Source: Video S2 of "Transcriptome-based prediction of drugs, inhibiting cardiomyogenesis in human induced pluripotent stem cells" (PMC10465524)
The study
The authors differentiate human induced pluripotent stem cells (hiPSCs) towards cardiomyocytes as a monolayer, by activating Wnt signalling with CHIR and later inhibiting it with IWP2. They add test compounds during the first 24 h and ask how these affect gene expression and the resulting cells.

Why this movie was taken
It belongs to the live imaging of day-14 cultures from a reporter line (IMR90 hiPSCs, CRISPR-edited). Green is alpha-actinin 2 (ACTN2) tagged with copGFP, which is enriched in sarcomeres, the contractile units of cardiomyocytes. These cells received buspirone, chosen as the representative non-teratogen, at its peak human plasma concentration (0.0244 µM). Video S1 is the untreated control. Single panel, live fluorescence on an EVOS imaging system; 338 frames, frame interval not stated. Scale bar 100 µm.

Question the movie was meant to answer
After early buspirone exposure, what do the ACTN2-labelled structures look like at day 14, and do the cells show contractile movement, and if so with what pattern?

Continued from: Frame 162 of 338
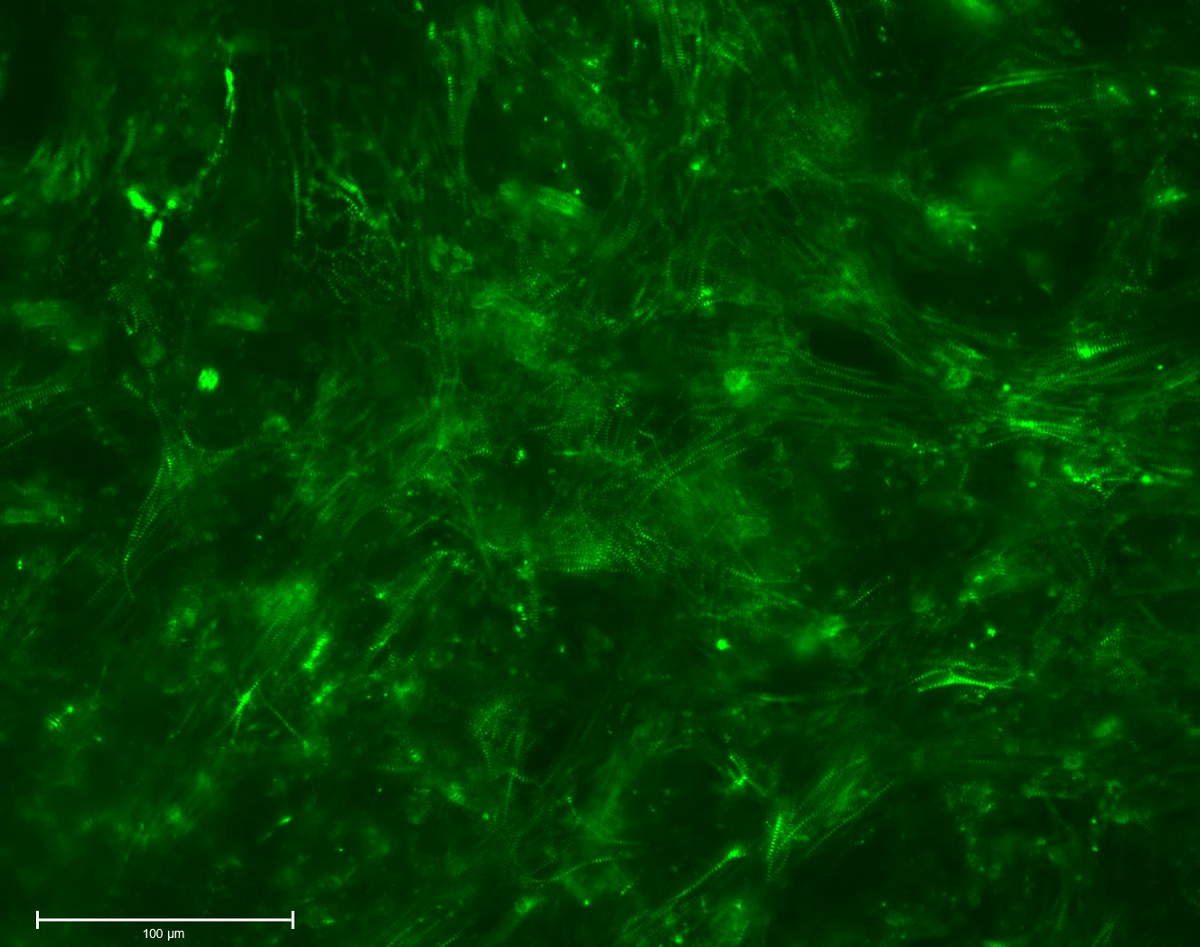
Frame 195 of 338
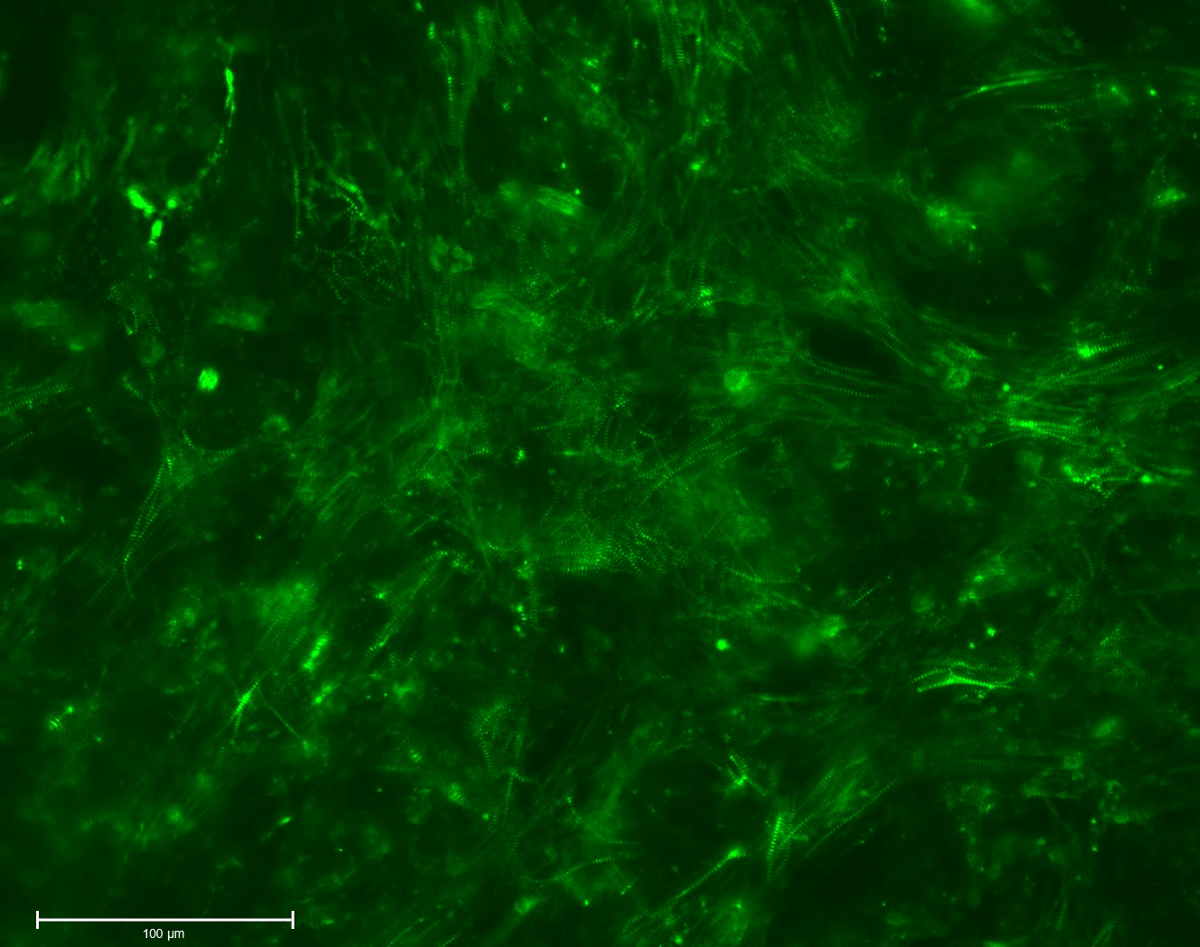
The cardiomyocyte layer completes one further beat and keeps its architecture. It relaxes around frame 169, rests, contracts at 184 and is near peak contraction at 195, so the forked cell, lacy meshwork and dense bundles again match their frame 162 positions. The Z-discs show no visible loss, assembly or realignment.

Rest and contraction each take about half of the cycle: the layer stays contracted for about 17 of every 33 frames. The small ACTN2-bright body in the central fibrils spends relaxation about 2 µm away from its contracted position, then is drawn back within a few frames when the layer contracts. A fast onset followed by a long hold is what a sustained calcium elevation would produce, though calcium is not imaged here.

The measured central ladder is short again at the end, about 1.44 µm against 1.57 µm at rest. Movement after early buspirone exposure is therefore active, rhythmic sarcomere shortening, not passive sway.

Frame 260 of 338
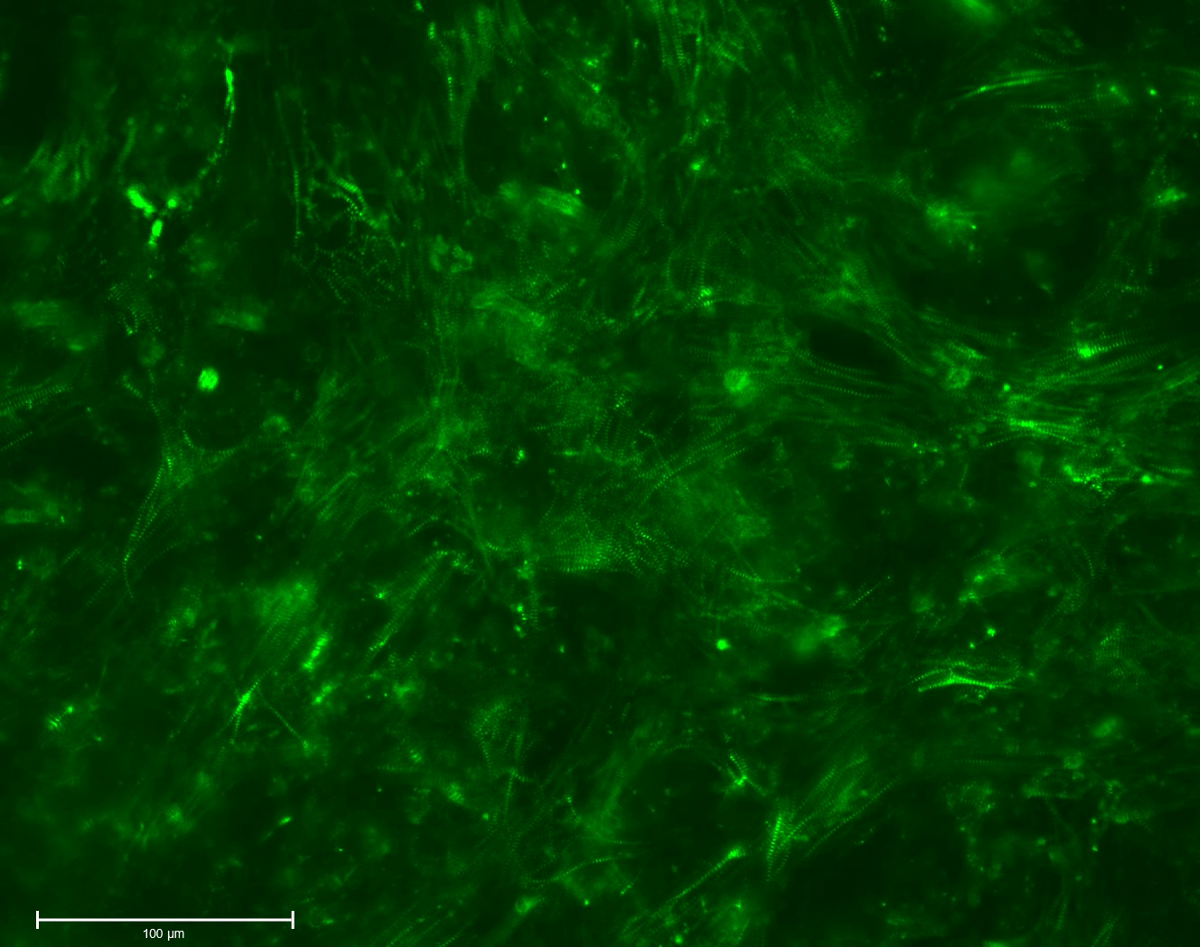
The cardiomyocyte layer beats twice more without remodelling. It relaxes around frames 201 and 234, contracts at 217 and 250, and is again contracted at 260, so the forked cell, lacy meshwork and dense bundles match frame 195 with their ACTN2 banding intact.

The small ACTN2-bright body in the central fibrils slides about 2 µm away from the rounded central cell in each relaxation, stays there through diastole, and is drawn back in contraction. The rounded cell shows almost no net displacement at peak contraction but is carried about 1 µm for a few frames at onset, so it is not fixed in place; opposing pulls probably balance around it.

The myofibrils beside the rounded cell stay visibly banded in both states, with no consistent change in spacing, while other ladders shorten by 8–12% in each contraction. Active shortening in some fibrils next to near-constant length in others means force is shared unevenly across the sheet.

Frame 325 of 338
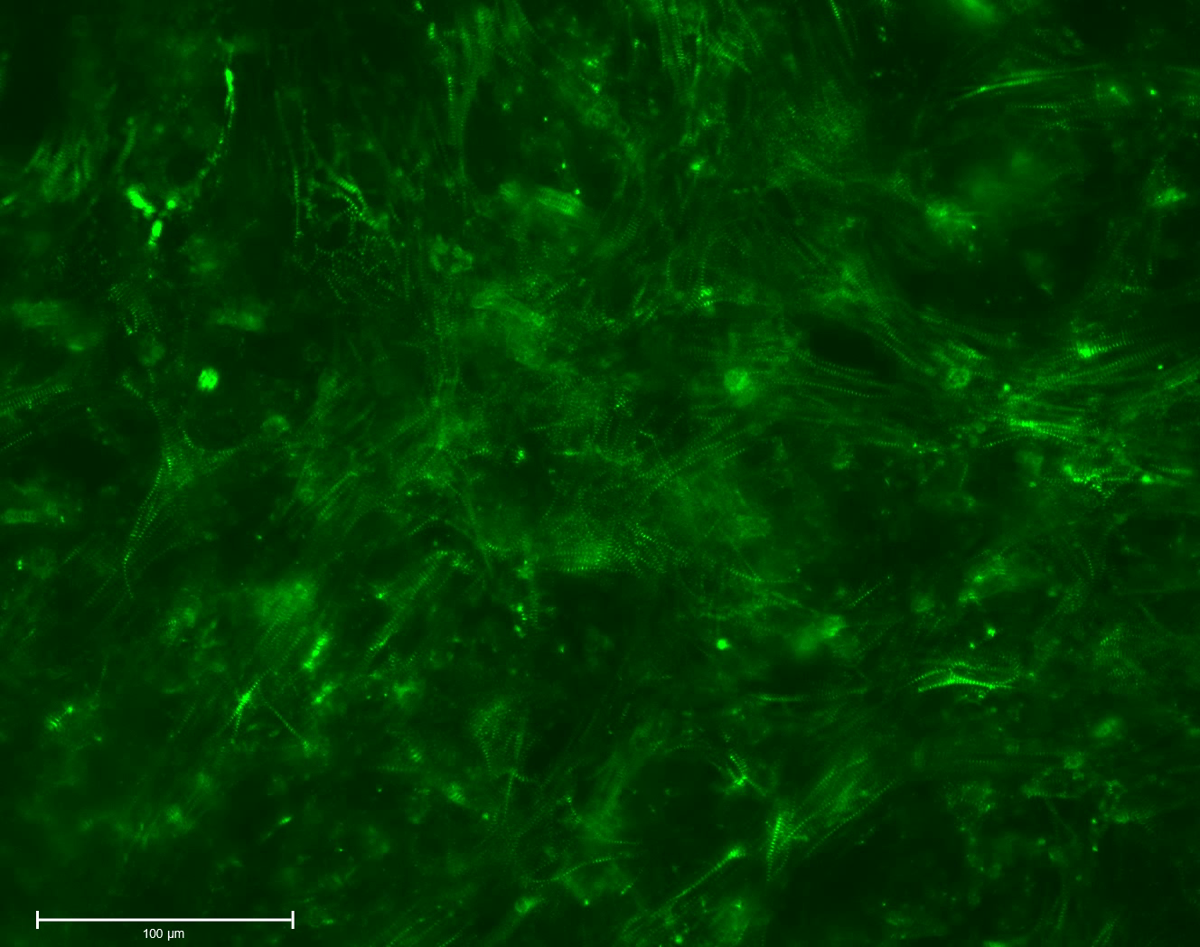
The cardiomyocyte layer goes through two more beats and ends contracted. It relaxes around frames 267 and 299 and contracts at 282 and 315, so the forked cell, lacy meshwork and dense bundles show no resolvable offset from frame 260 because both frames lie about ten frames into a contraction. Their persistent ACTN2 banding shows that repeated loading leaves the Z-discs and their attachments visibly intact.

The small ACTN2-bright body in the central fibrils spends each relaxation about 2 µm away from its contracted position. Contraction starts within one or two frames across the field, whereas relaxation takes several, which fits a fast spread of excitation followed by slower calcium removal and passive re-lengthening.

The central ladder measures about 1.44 µm at frame 325, the same as in earlier contractions, so neither timing nor shortening shows fatigue or run-down. Regular, active beating therefore persists after early buspirone exposure, though normal strength or rate can only be judged against the control.

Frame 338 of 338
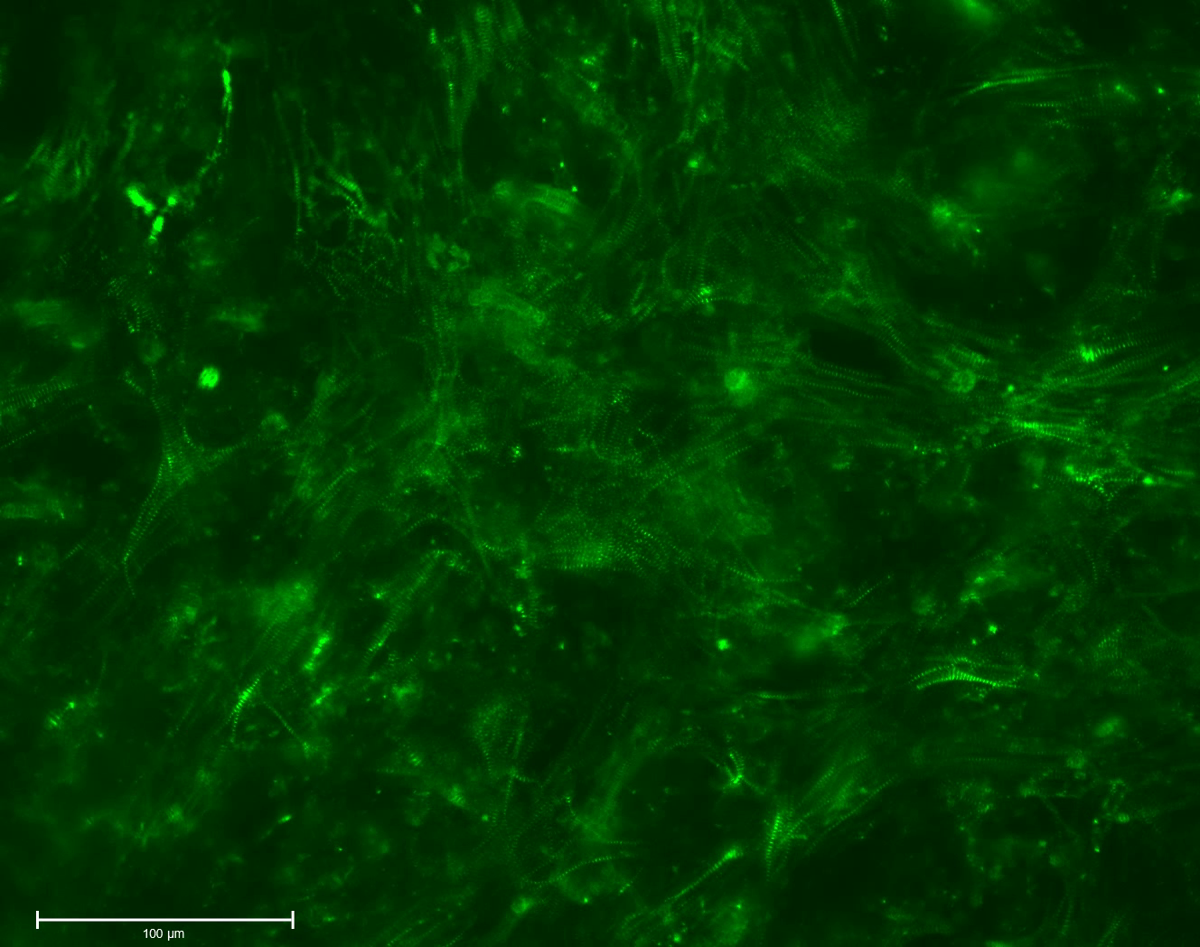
The cardiomyocyte layer relaxes once more and ends the movie in diastole. Between about frames 327 and 335, the small ACTN2-bright body in the central fibrils slides about 2 µm away from the rounded central cell, while fibrils and bright bodies on the far side move 1–2.5 µm the opposite way, so the tissue spreads between them. The layer is then almost still, within 0.1 µm of its position in earlier rests.

Sarcomeres lengthen as it lets go: the central ladder goes from about 1.44 to 1.58 µm and the forked cell from 1.50 to about 1.7 µm. Titin and surrounding attachments probably re-extend them as calcium falls.

Both sides of the field let go within a few frames of each other, but less tightly than they contract, with the forked cell ahead of structures near the edges. Coordinated onset probably comes from gap junctions, while the uneven release may reflect differences between cells in calcium removal and load. Intact sarcomeres, rhythmic movement and measurable shortening thus persist after early buspirone exposure; rate in real time and force remain unmeasured.

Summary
These day-14 cardiomyocytes turn actomyosin shortening into tissue movement. ACTN2 anchors actin at Z-discs, myosin draws the discs together, and titin and cell attachments restore length. ACTN2 banding runs through aligned bundles, crossing strands and a lacy meshwork, and persists from frame 1 to 338 with no visible remodelling.

The layer opens contracted, relaxes around frame 6, and then completes ten beats, with contraction onsets near frames 22, 55, 86, 119, 152, 184, 217, 250, 282 and 315. Onsets fall 32–33 frames apart. Each contraction lasts about 17 frames, half of the cycle. It starts across almost the whole field within one or two frames, first as a shared pull in one direction and then as local convergence; release is slower and less uniform.

The contracted state is identified by the sarcomeres themselves: in several clear ladders Z-disc spacing falls from about 1.6–1.8 to 1.45–1.6 µm, or 8–12%, with each beat followed, while others keep their length. Spontaneous membrane and calcium cycling probably paces this.

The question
The movie largely answers it. After early buspirone exposure, the ACTN2 structures are organised: striated myofibrils with spacing mostly near 1.5–1.8 µm at rest, variably aligned between cells and intact throughout. The cells contract, moving tissue typically 1 µm and up to about 2.5 µm, in an even rhythm that is coordinated across this field. The shortening is close to the 6.9% (day 12) to 9.3% (day 20) averages of another hiPSC reporter line (PMC6485312).

Beating rate in real time, force and the behaviour of the rest of the culture are not shown. The untreated control, Video S1, also holds striated, rhythmically moving myofibrils. It beats about every 11 frames, moves further in places (about 4 µm) and has longer parallel bundles. With one field each and no known frame interval, these differences cannot be assigned to buspirone.

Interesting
First, contraction fills half of each cycle. It could reflect the long action potential or slow calcium removal of immature hiPSC cardiomyocytes, or loading by neighbours. I am sure of the duration in frames and unsure of the cause. Record voltage, calcium and motion together at a known frame rate, with and without pacing.

Second, the rounded central cell is carried about 1 µm at each onset yet returns almost to its resting place at peak contraction. This favours a mechanical balance point over firm anchoring; whether the cell itself beats is unknown. Map calcium and traction forces, stain connexin 43, and block gap junctions to separate electrical coupling from towing.

Third, one stretch of the isolated forked cell overshoots as it lets go: in each of nine beats measured, a Z-disc gap of about 1.9 µm at rest briefly reaches about 2.0–2.5 µm before settling. Patterned hiPSC cardiomyocytes show similar "popping" of single sarcomeres late in contraction (PMC13574337). Here it may be that, or a neighbour still pulling after this cell has relaxed; confidence is moderate, from a single site. Faster volumetric imaging with Z-disc tracking, repeated on soft and stiff substrates, would distinguish them.

